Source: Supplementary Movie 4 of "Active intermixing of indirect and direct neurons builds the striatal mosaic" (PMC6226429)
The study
The striatum contains two types of projection neuron, direct and indirect pathway neurons. The authors ask how the two types become positioned in the embryonic mouse striatum, and what the transcription factor Ebf1, found in direct but not indirect neurons, does in this.

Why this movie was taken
It is one of the conditional-mutant recordings, to be compared with control slices and a second mutant. It shows an acute coronal slice (350 µm thick) from an embryonic day 15.5 mouse, genotype Dlx5/6::Cre;Ebf1 fl/-;Drd2-EGFP, in which Ebf1 is deleted in all striatal projection neurons. The single grey channel is Drd2-EGFP, which marks indirect pathway neurons; direct neurons are not labelled. Live two-photon imaging at 37 °C; each frame is a flattened stack of 100 planes 1 µm apart, one frame every 6 min, 39 frames, described as a 240-min recording. Single panel; no clock, scale bar or orientation is printed.

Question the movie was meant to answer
How do the GFP-labelled neurons behave within the striatum over about four hours when Ebf1 is missing: do they move, and if so in which directions and how fast?

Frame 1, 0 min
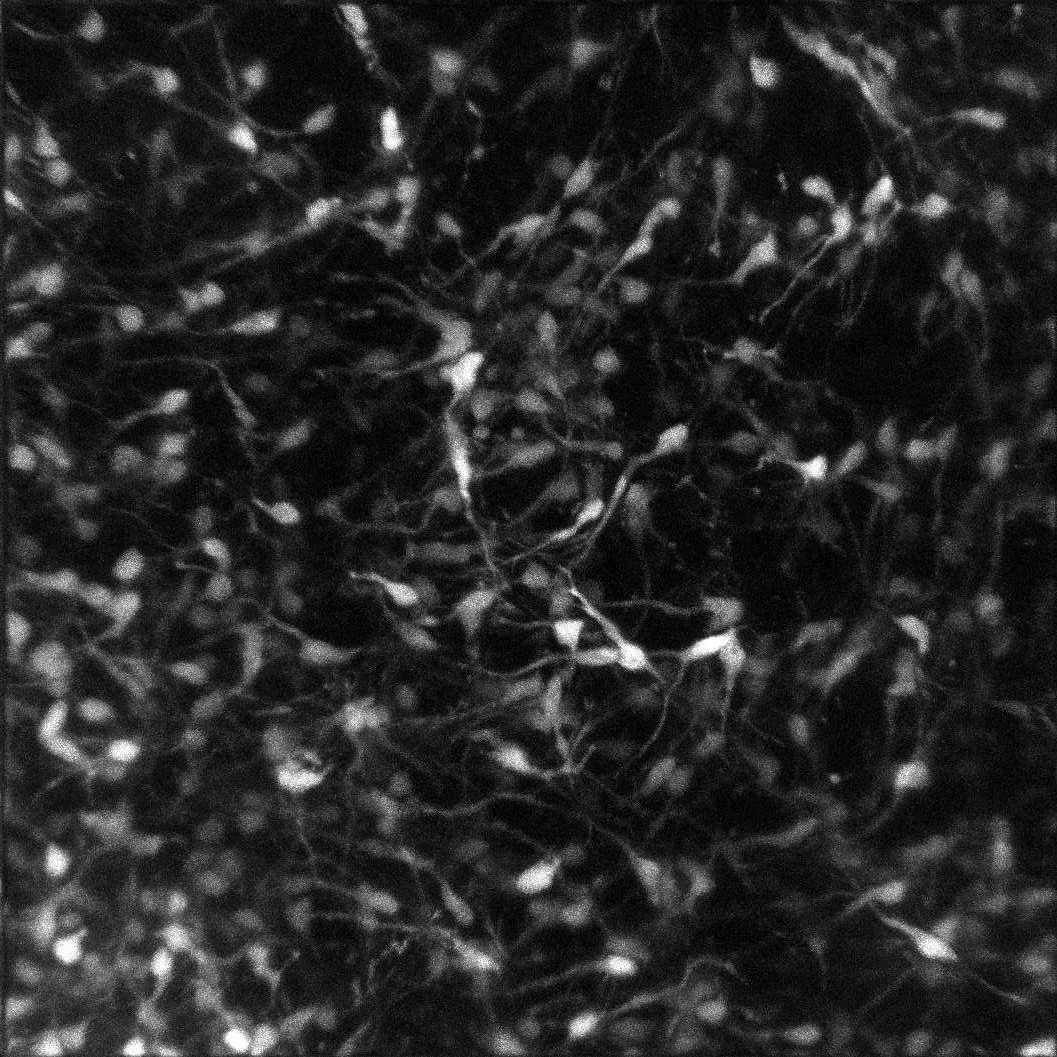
This is embryonic striatum, where two kinds of projection neuron are still sorting into position. Both arise from progenitors in the lateral ganglionic eminence and migrate out into the mantle, typically by extending a leading process and then pulling the nucleus and soma forward in steps. The Drd2-EGFP reporter shows indirect pathway neurons; direct pathway neurons are present but unlabelled, and probably occupy much of the dark space along with axon bundles and vessels. Because Ebf1 normally acts in direct neurons, any change in how the labelled cells move would most simply be an indirect effect of altered direct-neuron neighbours. That is the logic of the test, and it needs the control slices to be judged.

At the start, the labelled neurons are dispersed through the tissue, more crowded in one corner, with no sharp border. Many have the look of migrating cells: teardrop or spindle somata drawn into one or two long processes, some forked at the tip. Others look rounded, perhaps because their processes are dim or run in depth, which the projection flattens. The processes point in many directions rather than along one shared axis, suggesting that any migration here is multidirectional. Shape alone cannot show who is moving; a process could also be an early axon or dendrite.

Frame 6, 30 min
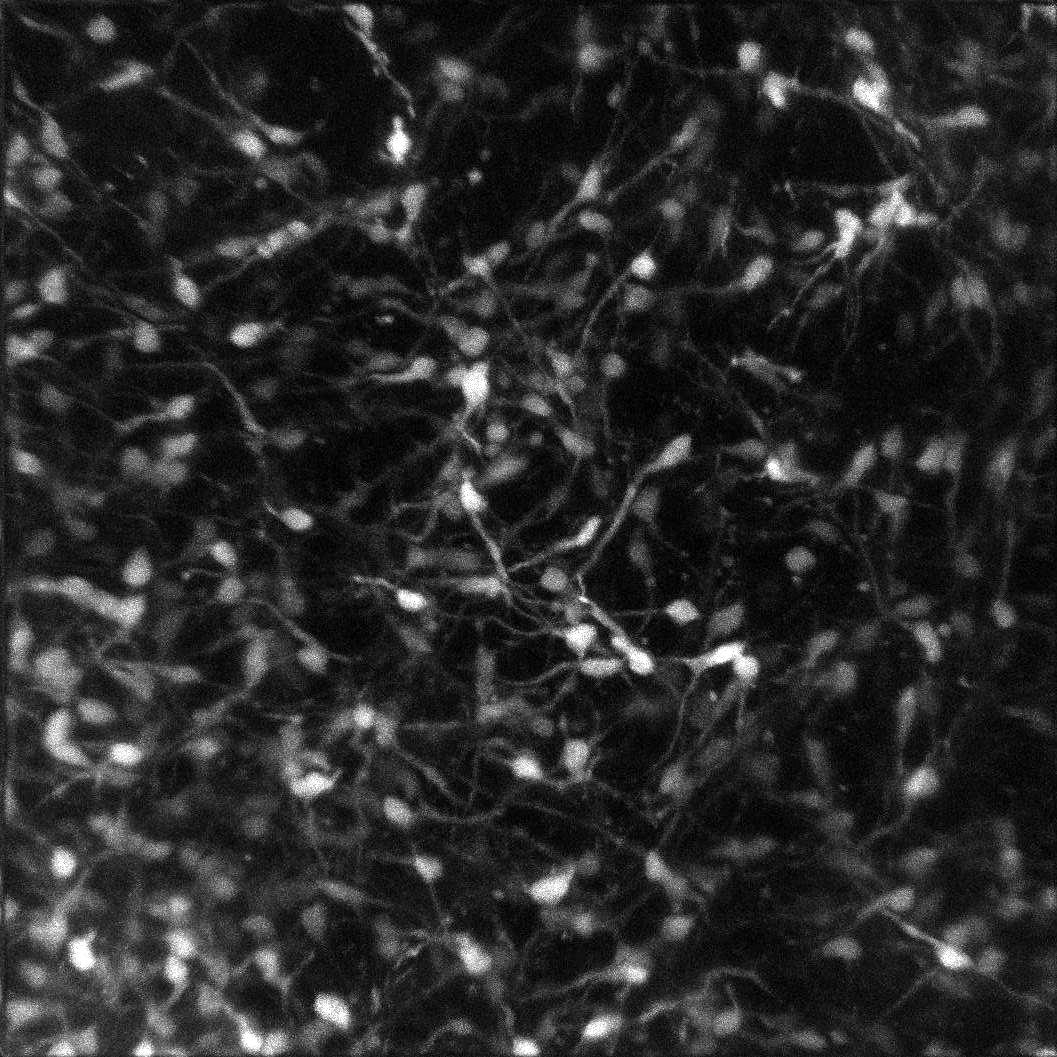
The labelled neurons are migrating without Ebf1, mostly in abrupt steps separated by pauses. In the centre, one soma springs along its long process by nearly two body lengths within the first 6 min, then holds position for the remaining 24 min. Another, drawn out along its process at the start, has advanced and become compact by 12 min, then stalls with the process still extended. A third waits until about 18 min, stretches into a bar by 24 min and rounds up at the forward end by 30 min, leaving a short tail. Not every move is abrupt: below the centre, a neuron works its way down its process by about one and a half body lengths between 6 and 24 min.

These somata follow their own processes, so those are leading processes. The three clearest steps all have a component toward one side, the side of the crowded corner, but the slower neuron and one near the upper right head the other way or downward, so movement is already multidirectional. Elongation then rounding fits nucleokinesis, probably driven by microtubule pulling and actomyosin contraction behind the nucleus. Other neurons with equally long processes barely move beyond a slight drift shared by the whole slice.

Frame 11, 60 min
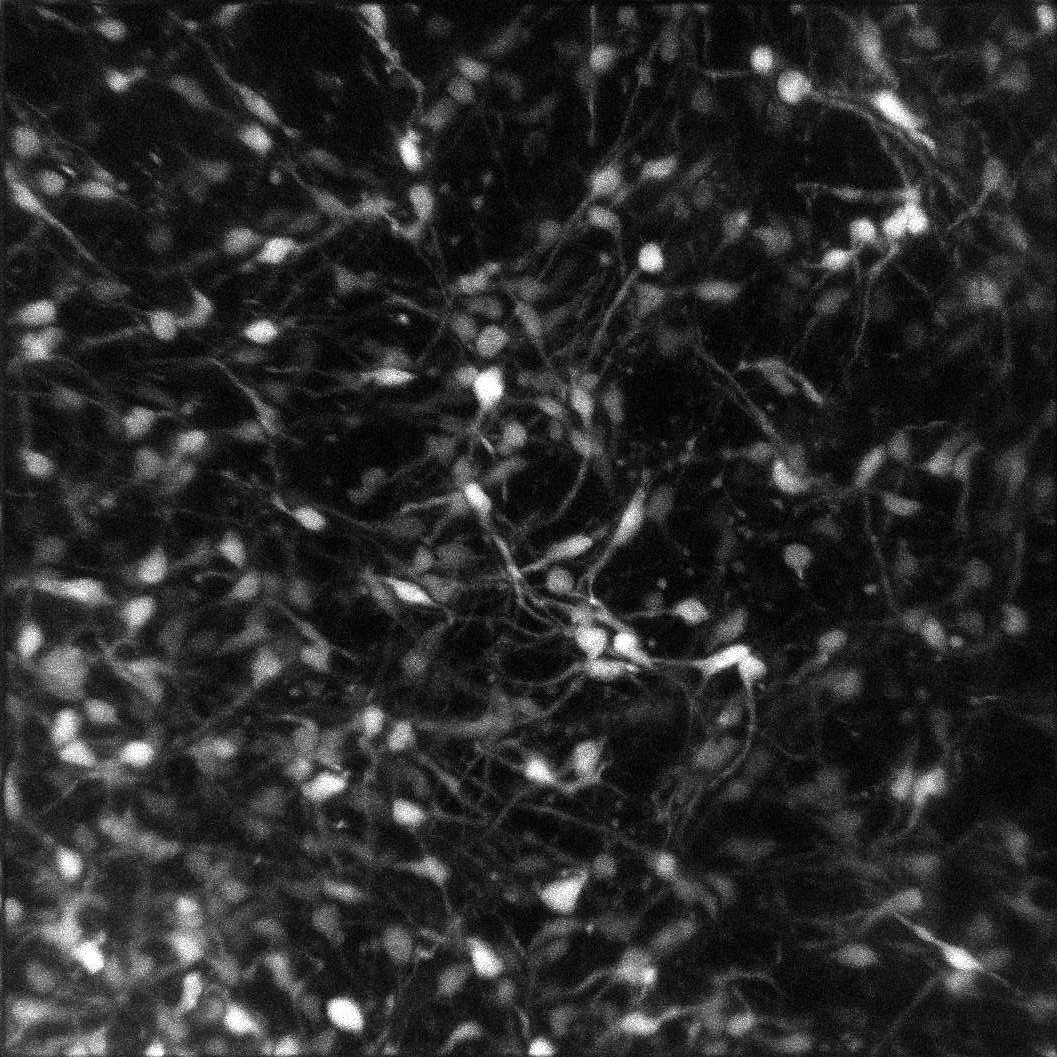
Without Ebf1, more indirect pathway neurons move along their leading processes, and they differ in tempo. The central neuron with the long curved process stretches by 42 min and draws its soma about three body lengths toward the knot of cells its process reaches, taking most of the interval. A neuron on the less central, left-hand side stays still until 48 min, becomes a bar at 54 min and is compact at the far end by 60 min, about two body lengths on. If a soma is about 10 µm long, that is roughly 20 µm in 12 min, a guess without a scale bar. The bar shape recurring in different cells strengthens the case for nucleokinesis.

One of the longest moves is closer to a glide. Toward the right-hand side, an elongated neuron slides down about three body lengths between 30 and 54 min, staying stretched, then rounds up against a bright neighbour; a cell may therefore take several steps with little pause between them. Several of the clearest steps lean toward the side with the crowded corner, too few to show a bias. Nearby neurons with equally long processes only drift with the slice, so having a process does not by itself trigger a step; probably the motor machinery is engaged intermittently.

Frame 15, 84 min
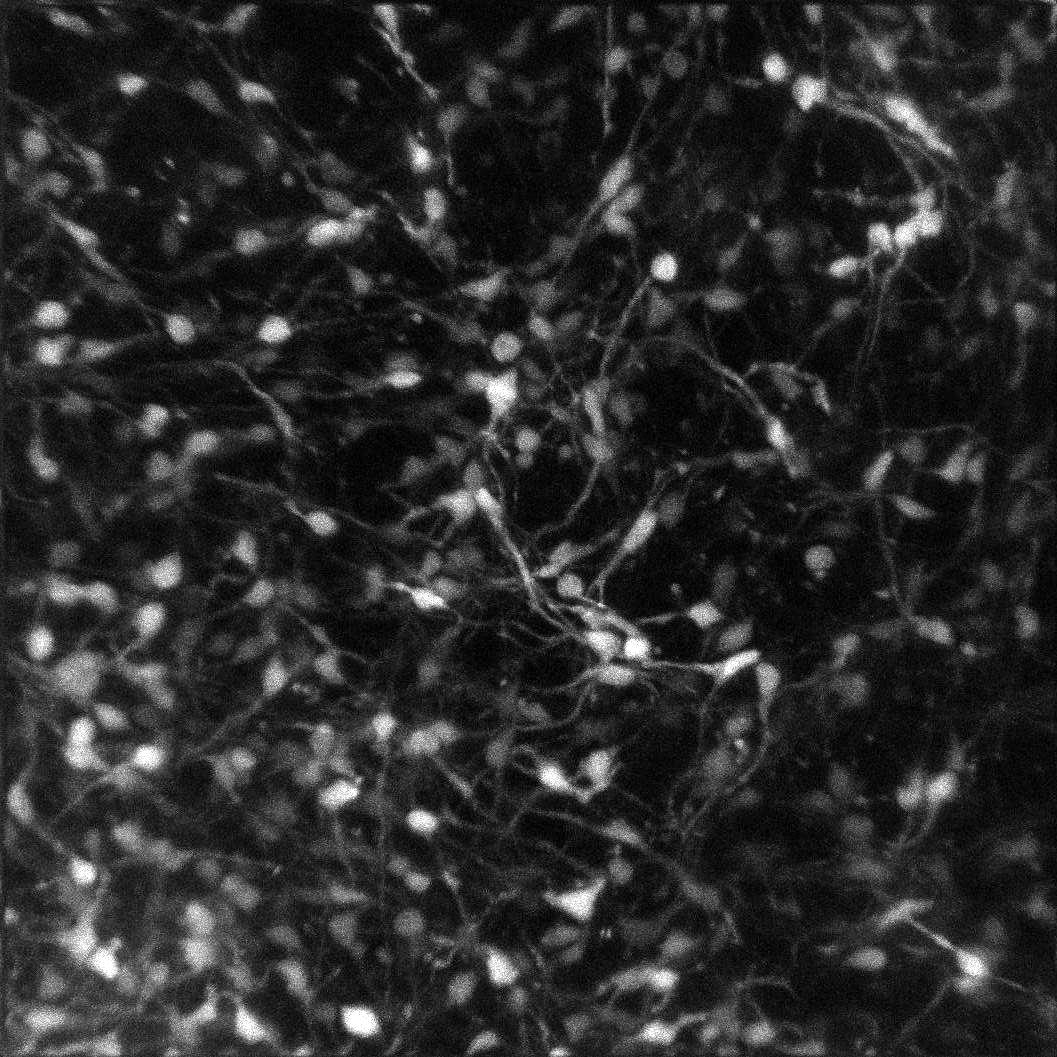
The indirect pathway neurons keep migrating without Ebf1, and neurons in different parts of the field take nearly opposite courses within the same minutes. Right of centre, a neuron holds still at the base of its long process until 72 min, stretches into a bar at 78 min and has drawn its soma along the process by 84 min. Below the central knot, another soma springs along its process by nearly two body lengths between 66 and 72 min, then slows and stays spindle-shaped. In the upper left, two somata instead advance more gradually, both toward the middle, so one is heading almost opposite to the first neuron.

These opposed headings suggest that each leading process sets its own cell's course, rather than one cue steering all cells. They do not remove the lean seen earlier: about two thirds of the larger displacements in this interval still have a component toward the side of the crowded corner. Many neighbours, including those in the central knot, move little beyond the slice's drift, so stepping remains intermittent. Below and right of the knot, dim cell-sized bodies gain bright granules between 66 and 84 min, perhaps a dying neuron or a phagocyte with GFP debris. Whether Ebf1 loss alters migration cannot be judged without controls.

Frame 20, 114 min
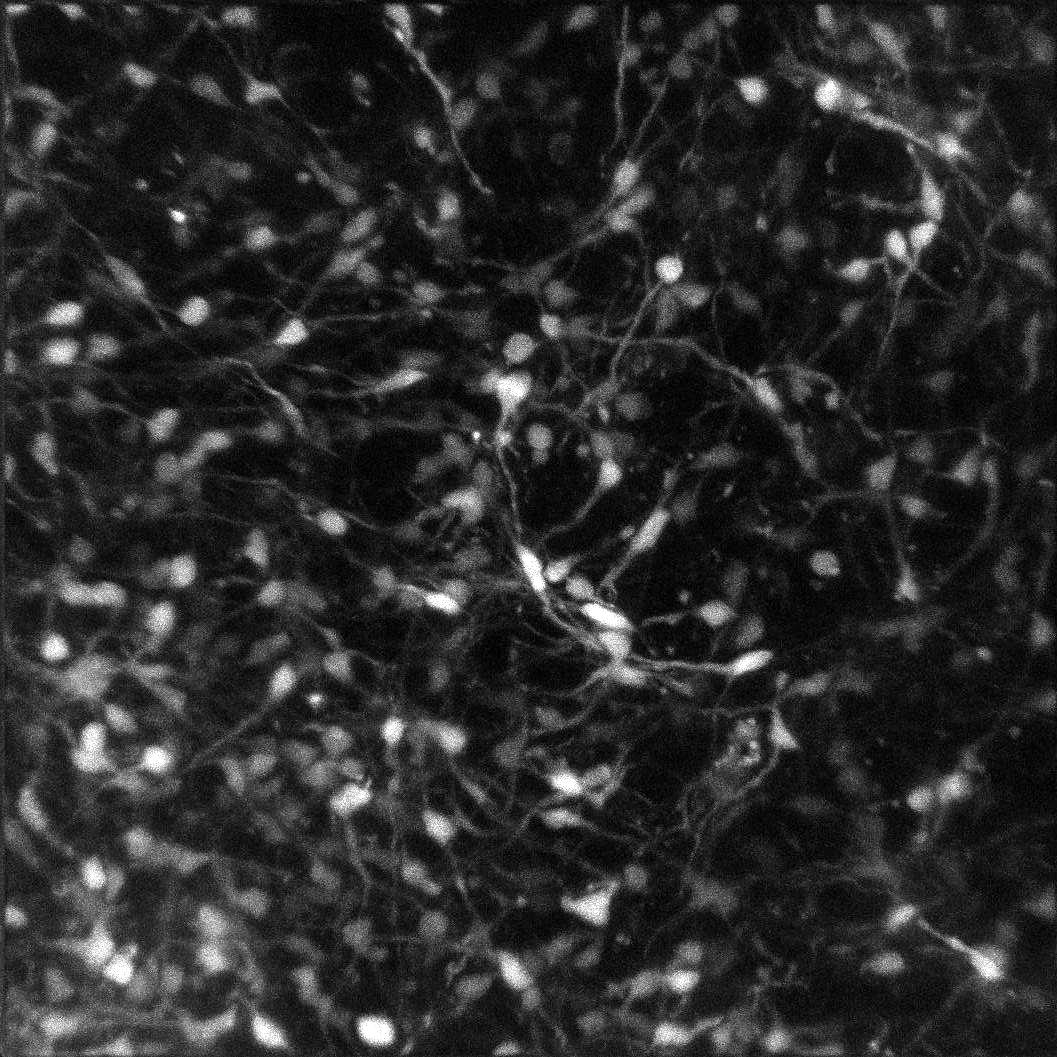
Without Ebf1, the indirect pathway neurons keep stepping, and two now move in opposite directions along what looks like the same central bundle of processes. One soma lies far back on its process until 90 min, then travels about two and a half body lengths toward the central knot by 102 min, slows, and ends spindle-shaped at the knot's edge. Within the knot, a bright round soma waits until 90 min, stretches into a curved bar by 96 min and draws itself back toward the newcomer. Neighbours' processes may serve as a shared track used in both directions, though the projection could overlay cells at different depths.

Nearby, another neuron lengthens and slides down its curved process toward the knot around 96 min, becoming compact by 102 min. A neuron beyond the knot takes a full step the other way: it stretches into its downward process at 96 min and has carried its soma about two body lengths down by 102, beside a body that now holds a ring of bright granules. Right of centre, the neuron that stepped at 78–84 min goes on up the same process by another body length or more, so one cell can step in series. Near the far upper edge, a round soma jumps away from its neighbour by 90 min, then nearly stops. Headings remain mixed, and many neurons with long processes still only drift.

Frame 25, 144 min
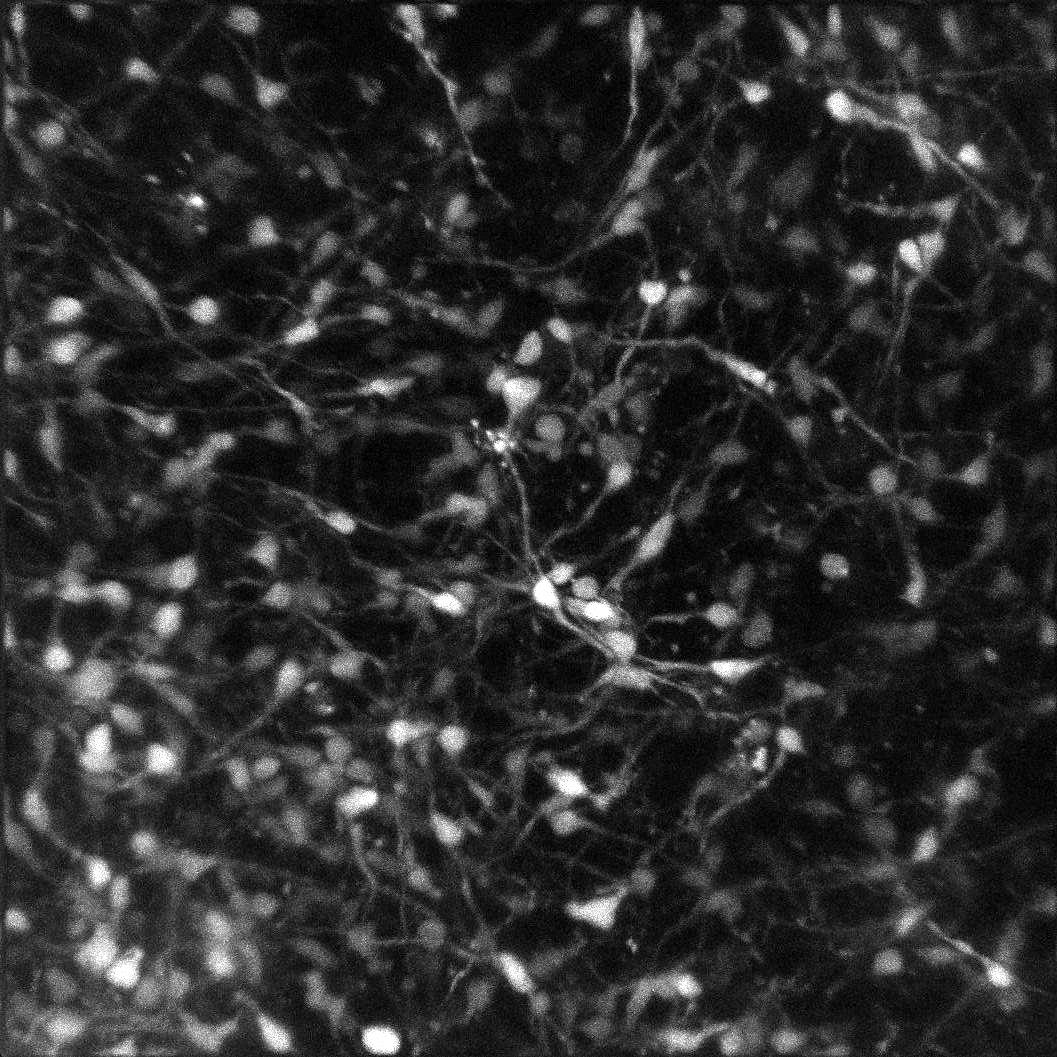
Without Ebf1, indirect pathway neurons go on stepping, and the front of the cell appears to change before the soma moves. Above and right of the central knot, a neuron sits still on its long curved process until 132 min. The process just ahead of it thickens by 138 min, and by 144 min the soma has stretched into it as a bar. In other migrating neurons, such a swelling carries the centrosome ahead of the nucleus; that probably applies here, though neither is labelled.

A round neuron above the knot is quicker. It narrows by 120 min, draws about a body length down its process by 126 min, leaving a speck behind, then rests. Near the upper right, another soma seems to slip upward around 126 min, while one enters at the top edge heading down. The newcomer at the knot edges in and rounds up as the cell facing it moves closer. Headings stay mixed, with long pauses.

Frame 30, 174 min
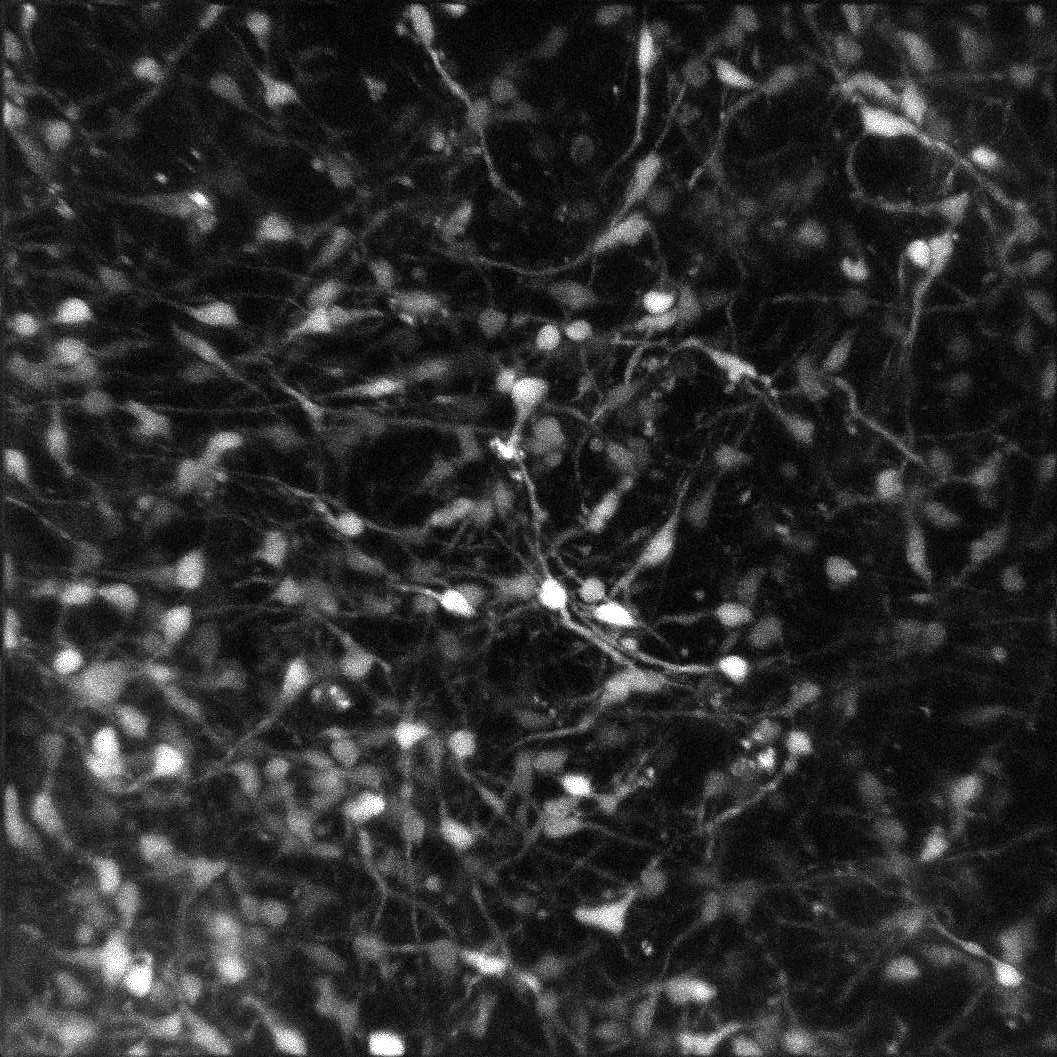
Without Ebf1, indirect pathway neurons still step after long pauses, and several cells go at nearly the same time in different directions. Above the central knot, a soma waits until 162 min, stretches by 168 and slides about a body length down its process toward the knot by 174. Well to its right, a soma starts the opposite way between 168 and 174, stretching into a bar up its process and leaving a bright fragment behind. Near the upper right, a round soma stays put until 162 min, then surges along its process toward the lower right by 168.

Not every change is a step. The spindle cell at the right end of the central bundle retracts its tail and rounds up by 156 min but keeps its leading process. A neuron near the lower edge does step: parked until 150 min as a spindle behind what looks like its own branched process, it stretches into the branches by 156 and has its soma among them by 162, drawing out a tail. It reads as a move into a front already laid out rather than a new turn; which branch the soma follows is probably how courses are set. One knot soma disappears by 156 min, its path unclear. Headings remain mixed.

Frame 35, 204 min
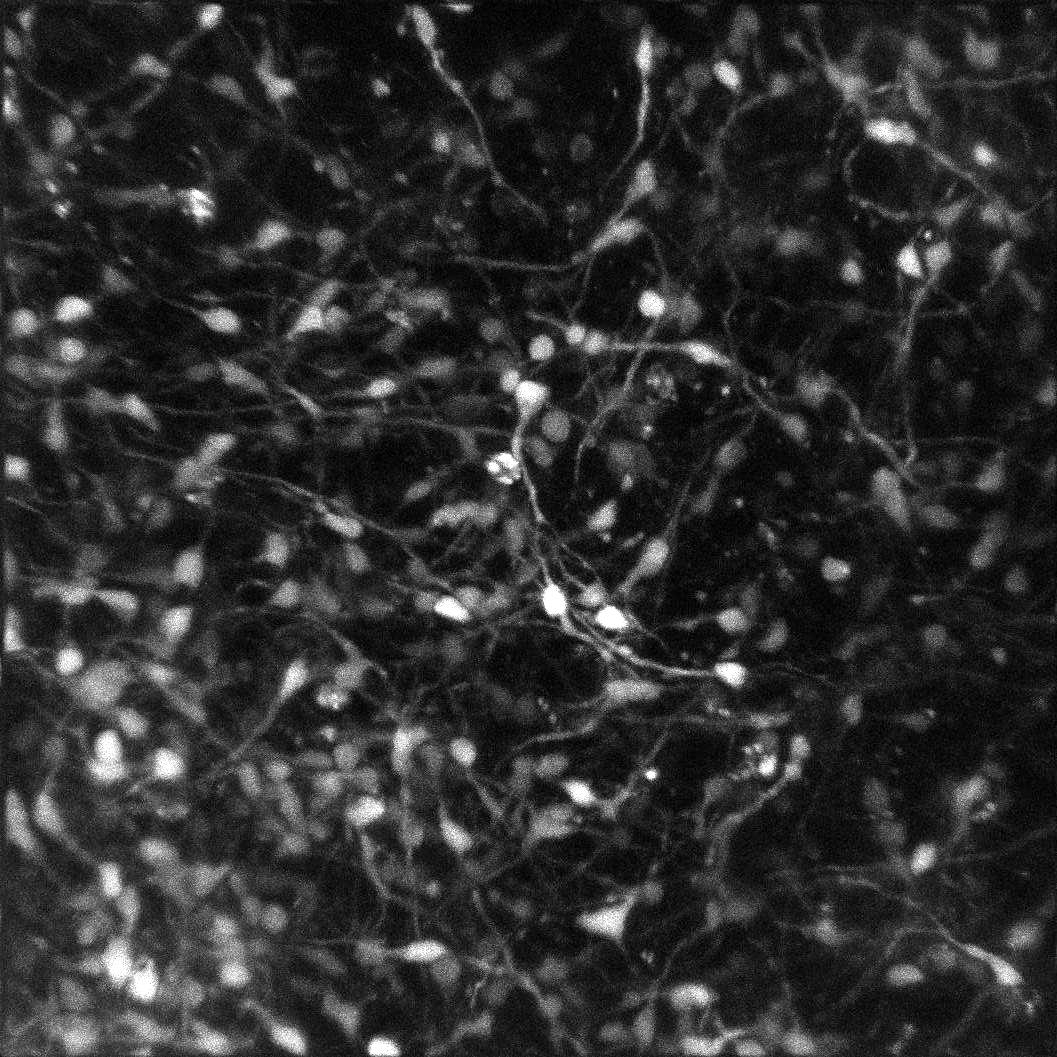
Without Ebf1, indirect pathway neurons can still make large steps late in the recording, and tempo still varies from cell to cell. Near the lower edge, the soma that had moved in among its branches holds until about 186 min, appears drawn out along its process at 192, and is compact about two body lengths to the left by 198. Right of the knot, the soma that had begun up its process goes on, gaining about two more body lengths by 192 until it meets a round neighbour. Above and right of the central knot, a neuron with a ragged, branched outline is slower. It smooths into a bar by 192 and has moved about one body length on along its arching process by 204, leaving a thin process behind. It is the neuron whose process thickened at 138 min, still on its original course, so the branches were probably side branches withdrawn or left behind rather than a new front.

Most of the knot and its bundle only drift, so adhesion or a long pause probably holds those cells.

Beside the bright process above the knot, a ragged fluorescent body becomes a round cluster of granules by 186. A dimmer cluster appears to its upper right. These could be dying neurons or phagocytes holding GFP debris, so they should not be counted as migration.

